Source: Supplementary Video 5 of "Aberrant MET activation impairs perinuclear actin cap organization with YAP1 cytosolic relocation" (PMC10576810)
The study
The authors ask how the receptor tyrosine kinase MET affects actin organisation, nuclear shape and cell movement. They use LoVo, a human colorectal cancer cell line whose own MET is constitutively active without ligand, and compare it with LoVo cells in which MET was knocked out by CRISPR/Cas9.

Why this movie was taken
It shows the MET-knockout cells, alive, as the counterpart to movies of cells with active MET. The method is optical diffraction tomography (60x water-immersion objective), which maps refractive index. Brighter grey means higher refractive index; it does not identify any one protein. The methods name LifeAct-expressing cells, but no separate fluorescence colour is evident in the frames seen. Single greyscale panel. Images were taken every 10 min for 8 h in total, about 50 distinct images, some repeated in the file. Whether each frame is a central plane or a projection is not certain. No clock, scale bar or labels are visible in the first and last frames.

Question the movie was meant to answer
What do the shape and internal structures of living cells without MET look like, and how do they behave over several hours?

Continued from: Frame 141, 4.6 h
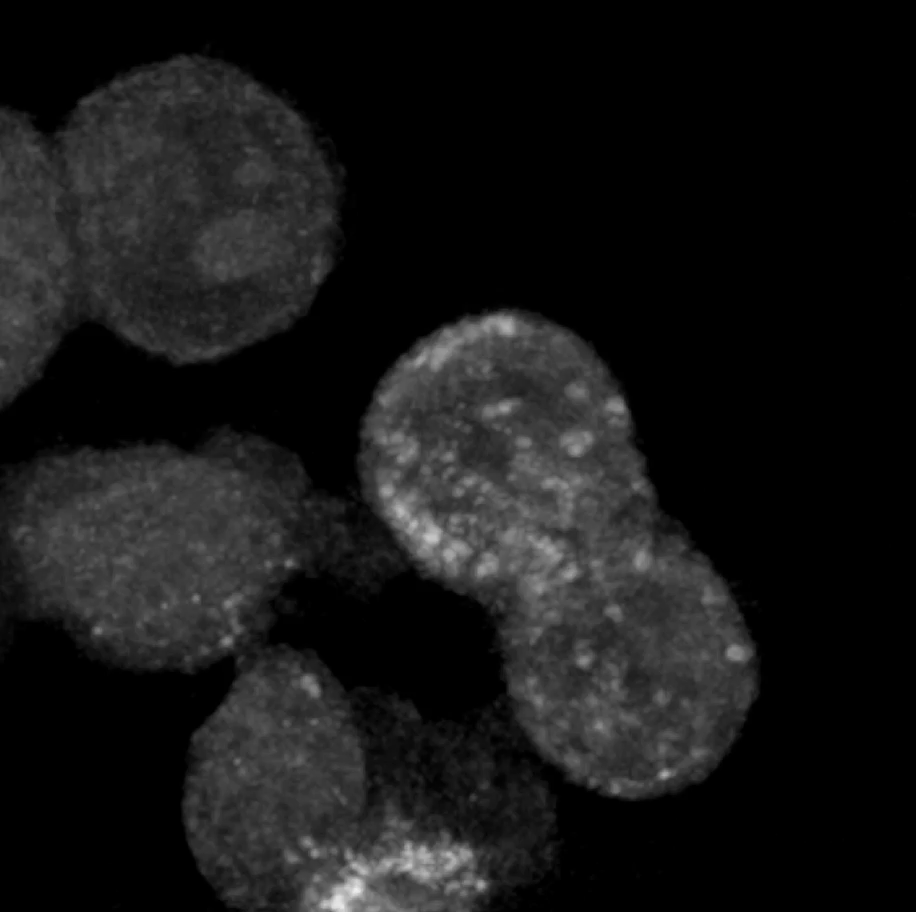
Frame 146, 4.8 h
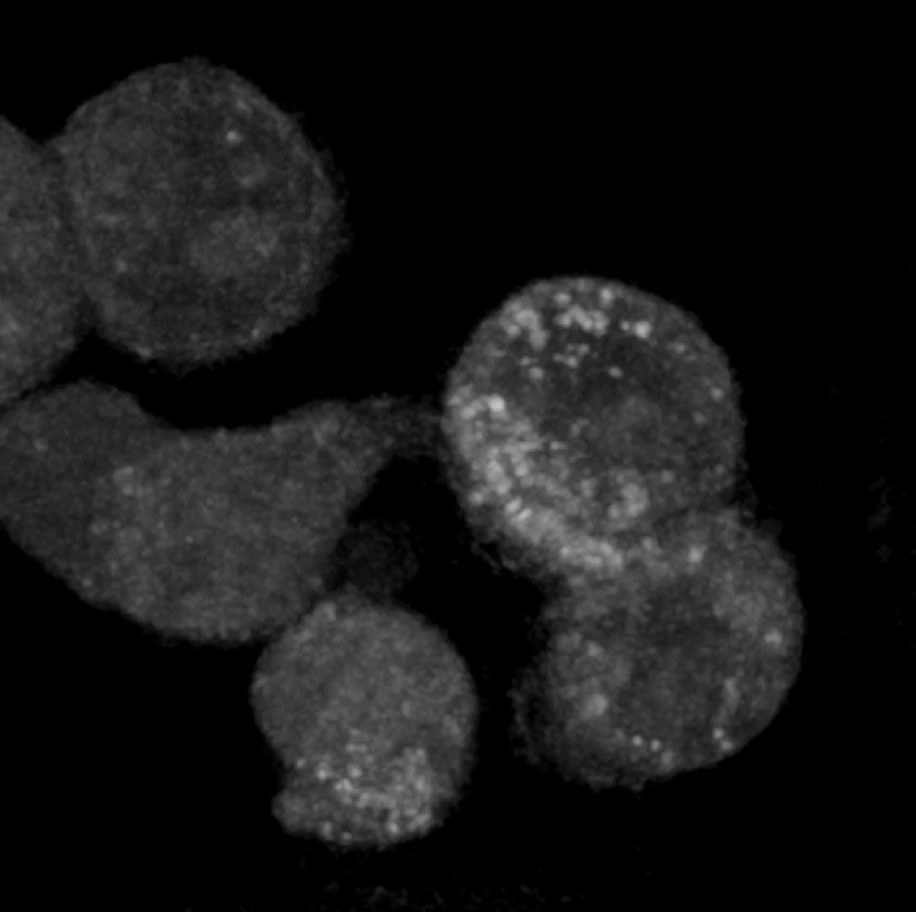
The two probable daughters survive and reorganise, so injury looks less likely and division of the larger partner more so. The lower one rounds up and most of the pale lobes around it disappear, as expected if the cortex reseals under blebs once furrowing ends. The very bright granules now lie within its far end, which supports their being the parent's, passed mostly to one daughter because they had gathered at that pole. A small knob there and a faint bleb near the other daughter show that the surface is still settling. The daughters still touch narrowly, but no midbody is resolved.

The upper daughter instead lengthens, with a broad bulge toward the upper pair and a thin, pale taper to the granular cell. That cell and the newcomer shift away together, so residual adhesion probably stretches the taper; active protrusion is also possible. It lacks the form of a lamellipodium.

The granular cell re-rounds, and its boundary with the newcomer becomes clearer, again arguing against fusion. The newcomer gains a ragged, pale fringe.

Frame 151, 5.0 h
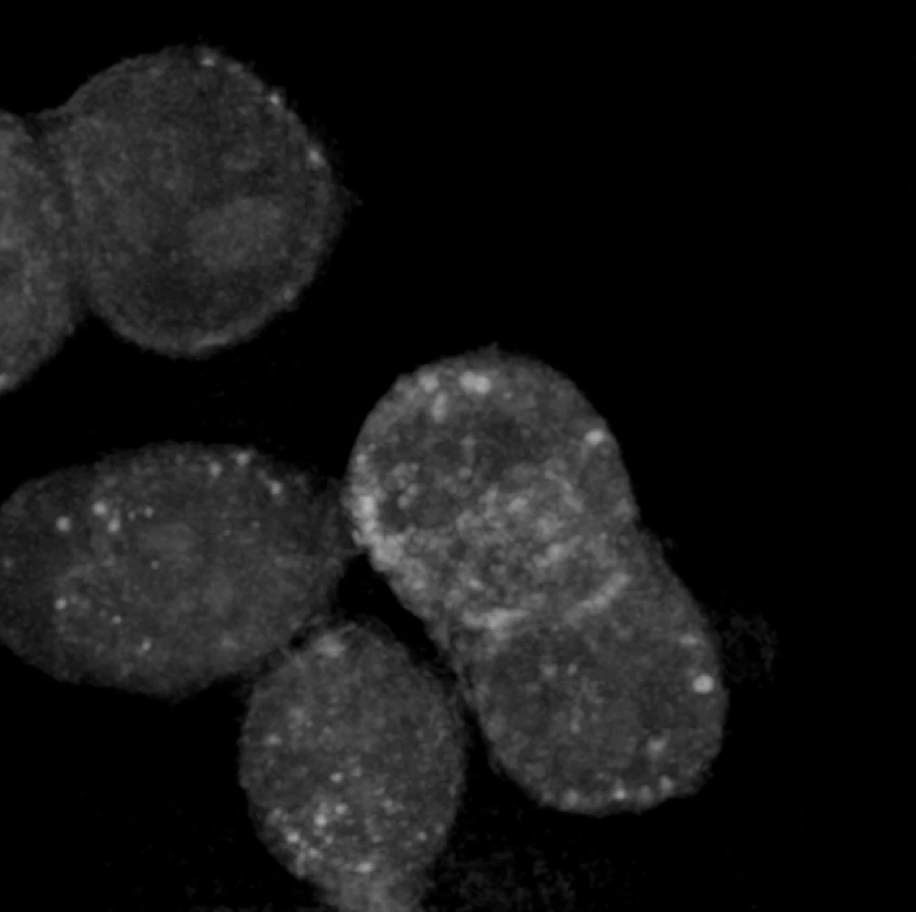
The granular cell and the newcomer compact against each other: their deep waist fills in, and the two rounded bodies become a single capsule-shaped outline. Adhesion is probably again outweighing the tension that rounds each free surface, making this the latest turn in a reversible cycle rather than steady junction building. Short dense bands near the interface, with a less dense, probably nuclear region beyond them in the newcomer, fit two separate cells, though the bands could be packed organelles rather than junction material. The pair also moves back against the probable daughters.

The upper daughter loses its bulge and thin taper and becomes a smooth oval, so the taper was probably a stretched adhesion rather than crawling. Both daughters now look less uniform, with discrete granules and, in the upper one, a faint smooth body, perhaps a re-forming nucleolus after mitosis. The lower one extends a blunt process away from its sister, perhaps a bleb or early protrusion. Granules changed in every cell at once, so focal depth probably contributes.

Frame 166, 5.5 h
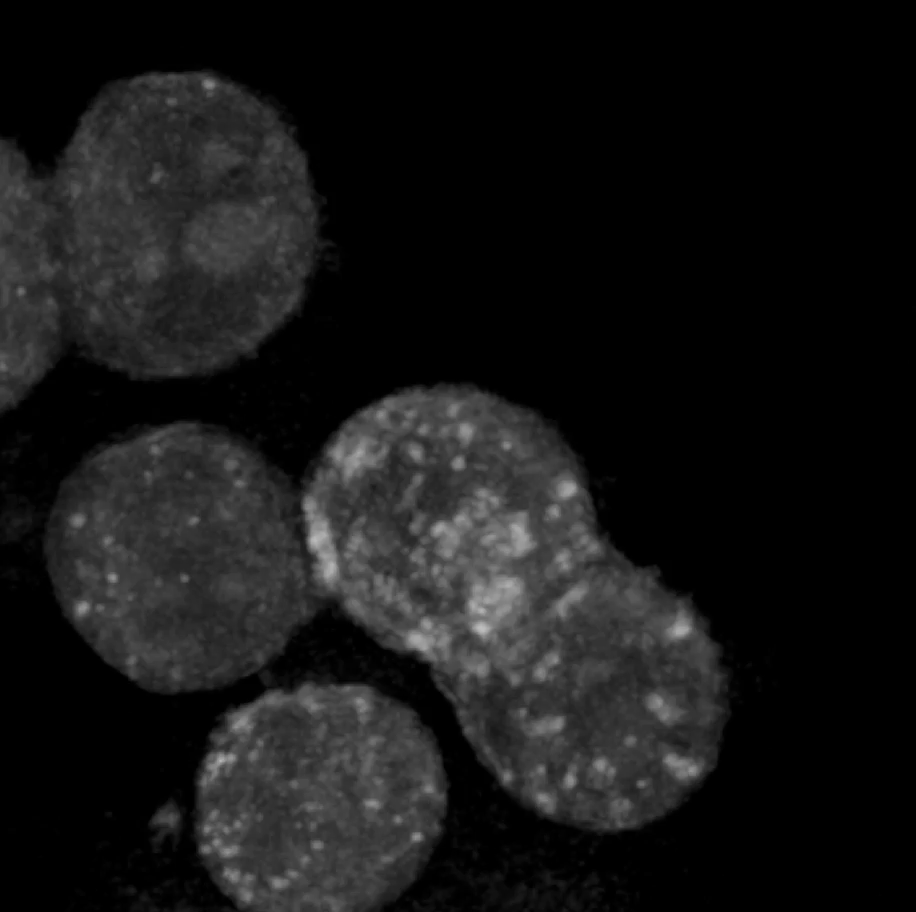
The two probable daughters finish rounding up, and neither spreads. The upper one goes from an oval to nearly a circle, mostly by 5.1 h, while the lower one's blunt process shrinks and is gone by 5.3 h, so it was probably a bleb or retracting tail. Each is now about 0.7 of the parent's diameter. Cortical tension seems to dominate again. Adherent epithelial daughters usually re-flatten after division, so roundness almost an hour later fits weak adhesion. It is not specific to losing MET, because daughters of MET-active LoVo cells filmed by the same method stay round for nearly three hours. The sisters barely touch by 5.5 h, with no midbody resolved, and the upper one's possible nucleolus is no longer clear.

The granular cell and newcomer stay joined while their waist partly returns, continuing the reversible cycle. A dense layer persists in the granular cell where it meets the upper daughter, probably granules packed beneath the cortex, and its central granules gather into larger clumps. The newcomer now shows coarse clumps too, so its early shortage of granules is no strong objection to its being a daughter, though focal depth may contribute.

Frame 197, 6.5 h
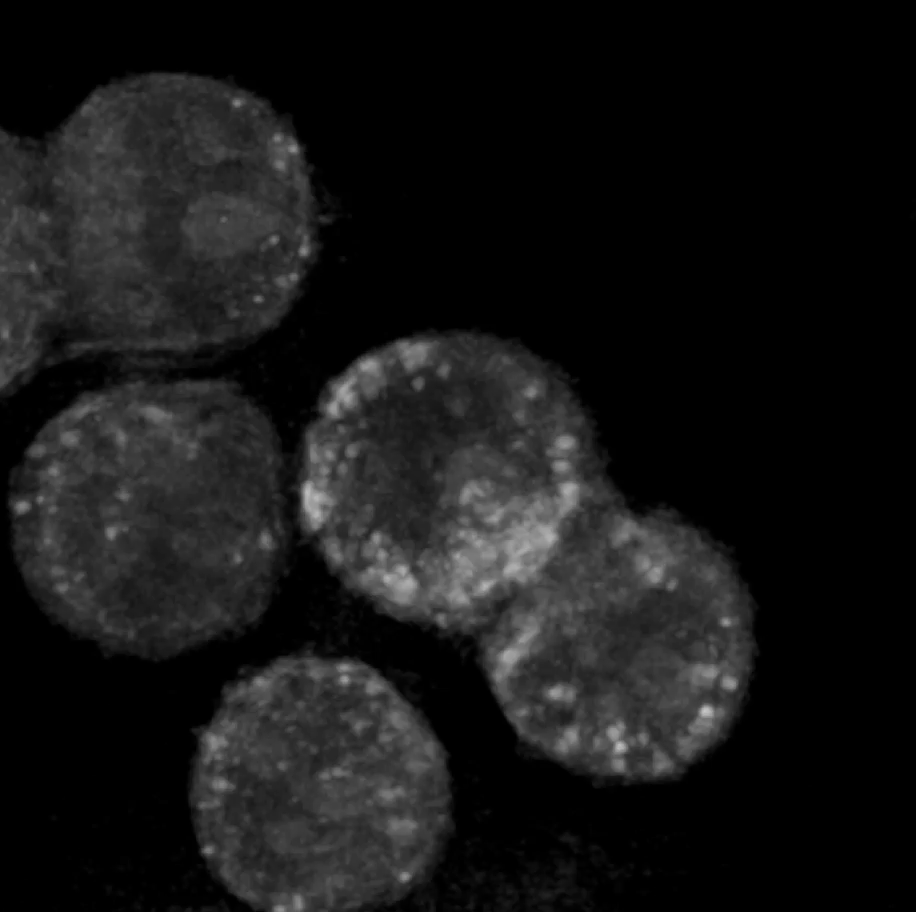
The two probable daughters of the partner rebuild their nuclei. Smooth bodies in less dense areas appear in the lower one from about 5.7 h and in the upper one from about 6.0 h, roughly an hour or more after they separated, as expected for nucleoli re-forming after mitosis. They stand clear of each other with no visible bridge and remain round, so mitotic rounding alone hardly explains their shape; MET-active daughters in this study are just as round. The upper daughter and the upper cell flatten slightly where they face each other, perhaps an early contact.

The granular MET-knockout cell sorts its contents into a polarised layout. Granules clear from its middle, and by 6.3 h a less dense, probably nuclear region lies off-centre, rimmed by cortical granules and backed by a dense crowd facing the newcomer. Transport toward the microtubule-organising centre could gather them, or the nucleus could push them aside; rotation would look similar. Its contact with the newcomer holds but narrows slightly by 6.5 h. It also parts from the upper daughter while keeping its dense edge, which supports subcortical granules over junction material.

The newcomer carries a pale, granule-free lobe on its free side from about 5.6 h, broadest at 6.0–6.3 h and gone by 6.5 h, so this was probably blebbing, not lasting spreading.

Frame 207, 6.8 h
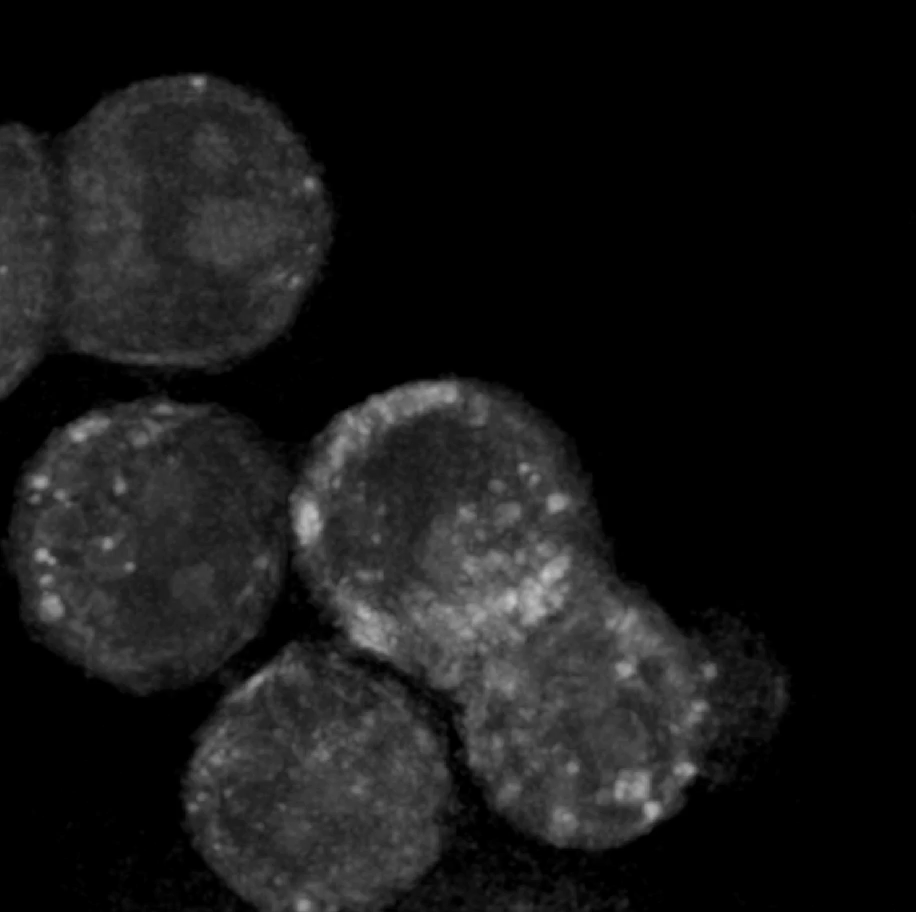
The newcomer again pushes out a broad, pale lobe from its free side, where a similar one had vanished by 6.5 h, while its body compacts against the granular cell. Only a thin fringe shows at 6.7 h, on the side toward the lower daughter, so the lobe swells within about ten minutes; it lacks granules, as expected for a bleb filled by cytoplasm where membrane leaves the cortex. Return at the same site suggests a patch of weak membrane-cortex attachment, or one appendage turning in and out of view. Their waist looks shallower, so contraction and adhesion may be acting together.

The lower daughter retreats slightly by 6.7 h, then returns and points toward the gap between its sister and the granular cell. A narrow gap remains along the granular cell, so this is close approach, not proven contact.

The upper daughter regains a smooth body in a less dense centre, and the lower one shows similar bodies briefly at 6.7 h. These are probably the nucleoli re-formed after division, with focus affecting their visibility. The upper daughter rounds away from the upper cell, weakening the early-contact suggestion.

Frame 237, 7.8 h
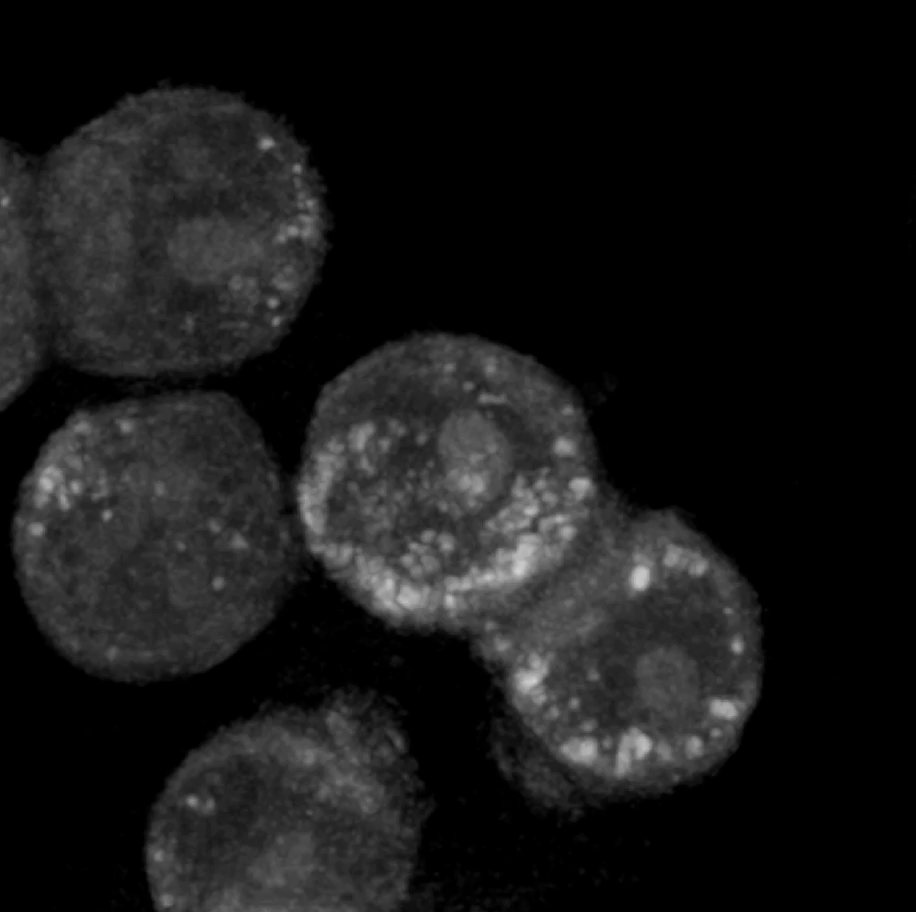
The newcomer keeps blebbing without turning its protrusions into spreading or crawling. Its pale, granule-free lobe shrinks to a fringe by 7.2 h, swells again from 7.3 to 7.7 h, then disappears as another lies on the side facing the lower daughter at 7.8 h. Blebs in other cells usually last only minutes, so these are probably repeated failures of membrane-cortex attachment.

The newcomer's body rounds up, and from about 7.0 h granules ring a less dense centre with one smooth body, probably a rounded nucleus and nucleolus. The granular cell clears its dense cap and packs granules toward both neighbours as its own probable nucleolus becomes prominent; transport, rotation or focus could contribute. Their contact survives although the waist returns, with granules lining mainly the granular cell's side.

The lower daughter moves away, returns at 7.3 h, then separates clearly and carries a ragged lobe by 7.8 h. Its close approach therefore built no lasting contact, and this back-and-forth still fits weak attachment better than directed migration.

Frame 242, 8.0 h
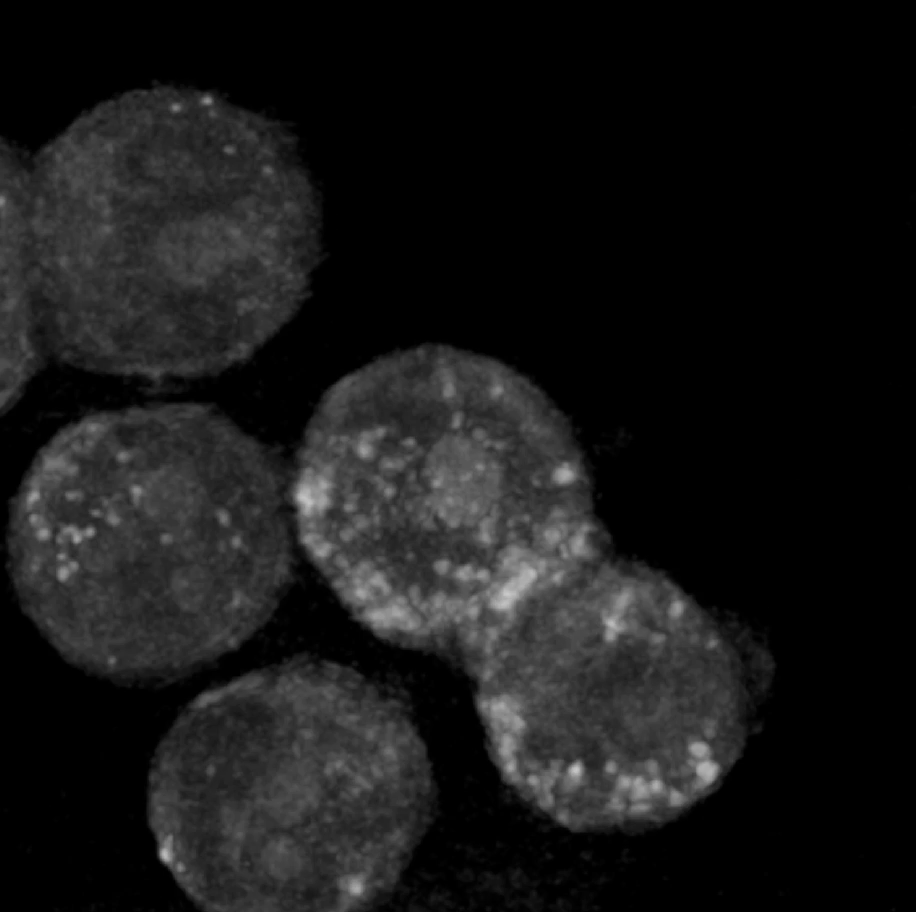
The MET-knockout cells end the movie as they began, round and without a lamellipodium, but their surfaces are still active. The newcomer loses the pale lobe facing the lower daughter while a small, ragged fringe appears on its opposite free side, and the lower daughter's lobe is gone too. Such quick loss and relocation fits blebs that retract as the cortex reforms, with no side held as a stable front. The lower daughter rounds up and drifts back toward its sister, but a gap remains.

The granular cell and newcomer stay joined at a waist, with granules still crowding the granular cell's side. The newcomer's probable nucleolus fades and the upper cell loses its edge granules at the same time, so changed focal depth probably contributes.

Over eight hours these cells remodel, adhere reversibly and probably divide twice without spreading. Lost MET-driven protrusion could contribute, but MET-active LoVo cells filmed by the same method in this study are also mostly round or oval, and they bleb as they divide and stay round afterwards, so these features alone cannot be assigned to MET loss. Weak attachment in this preparation or the short time filmed may matter more. Nuclei seem rounded where visible, though their boundaries remain too faint to measure.

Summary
MET-knockout LoVo cells stay round for eight hours but are not inert: two of them probably divide. The granule-rich cell shows no nucleus up to 1.6 h, contracts and blebs violently at 1.7–2.1 h, and by 2.5 h is replaced by two round bodies, each about two thirds of its diameter, although no furrow or chromosome separation was caught. The partner shows a clearer sequence: its nucleoli vanish between 3.0 and 3.3 h, it elongates at 4.5 h with two dense bands, becomes two bodies flanked by blebs at 4.6 h, and yields two round cells by 5.5 h whose probable nucleoli re-form from about 5.7–6.0 h. Both are still round at 8.0 h. The granular cell and newcomer, probably sisters, stay joined from about 4.0 h while their waist changes reversibly, so adhesion and cortical tension probably compete at a flexible contact. The newcomer's pale lobe swells and retracts repeatedly, strongly from about 5.6 h, without becoming a stable front. Granules, probably lipid droplets, regroup throughout, though rotation and focus contribute.

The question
The movie answers partly. Living cells without MET are nearly spherical, with no lamellipodium (0.0, 5.5 and 8.0 h). Inside are dense granules, often beneath the cortex, and less dense, probably nuclear centres with smooth probable nucleoli (upper cell at 4.6 and 5.5 h; granular cell at 8.0 h), matching the density order measured in other human cells (PMC7732746). Nuclei seem rounded, but their boundaries are too faint to measure. The cells bleb, adhere reversibly, probably divide and shift locally, without directed crawling. Actin organisation cannot be read from refractive index. The movie cannot assign roundness or blebbing to MET loss: MET-active LoVo cells filmed the same way are also mostly round or oval, bleb as they divide and give daughters that stay round. Conversely, the study's two-day MET-knockout movie shows knockout cells that do elongate and form long processes. Few cells and possible weak attachment limit the comparison.

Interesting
First, probable daughters stay round for over three hours after the 4.6 h separation. Their diameters are about 0.7 of the parent's, slightly below the 0.8 expected for halved volume, perhaps because the parent was flattened or swollen. I am confident of this division and fairly confident of the earlier one. Because MET-active daughters also stay round for nearly three hours, weak substrate adhesion shared by both lines is a likelier cause than MET loss. Test with a histone marker, longer filming, MET re-expression and different substrates.

Second, granules may be inherited unequally: the newcomer at 2.8 h has far fewer than the granular cell, and bright granules lie toward one daughter at 4.6 h. This could give sisters different lipid stores, but the difference fades later and focus may explain it. My confidence is low. Test with lipid-droplet dye and full three-dimensional tracking through division.

Third, granules crowd the granular cell's side of its contact at 8.0 h, while the waist changes reversibly. Contact may orient microtubule transport, or the nucleus may displace granules. I am confident of the crowding, not the mechanism. Test with tubulin and E-cadherin imaging, plus nocodazole or E-cadherin blocking.

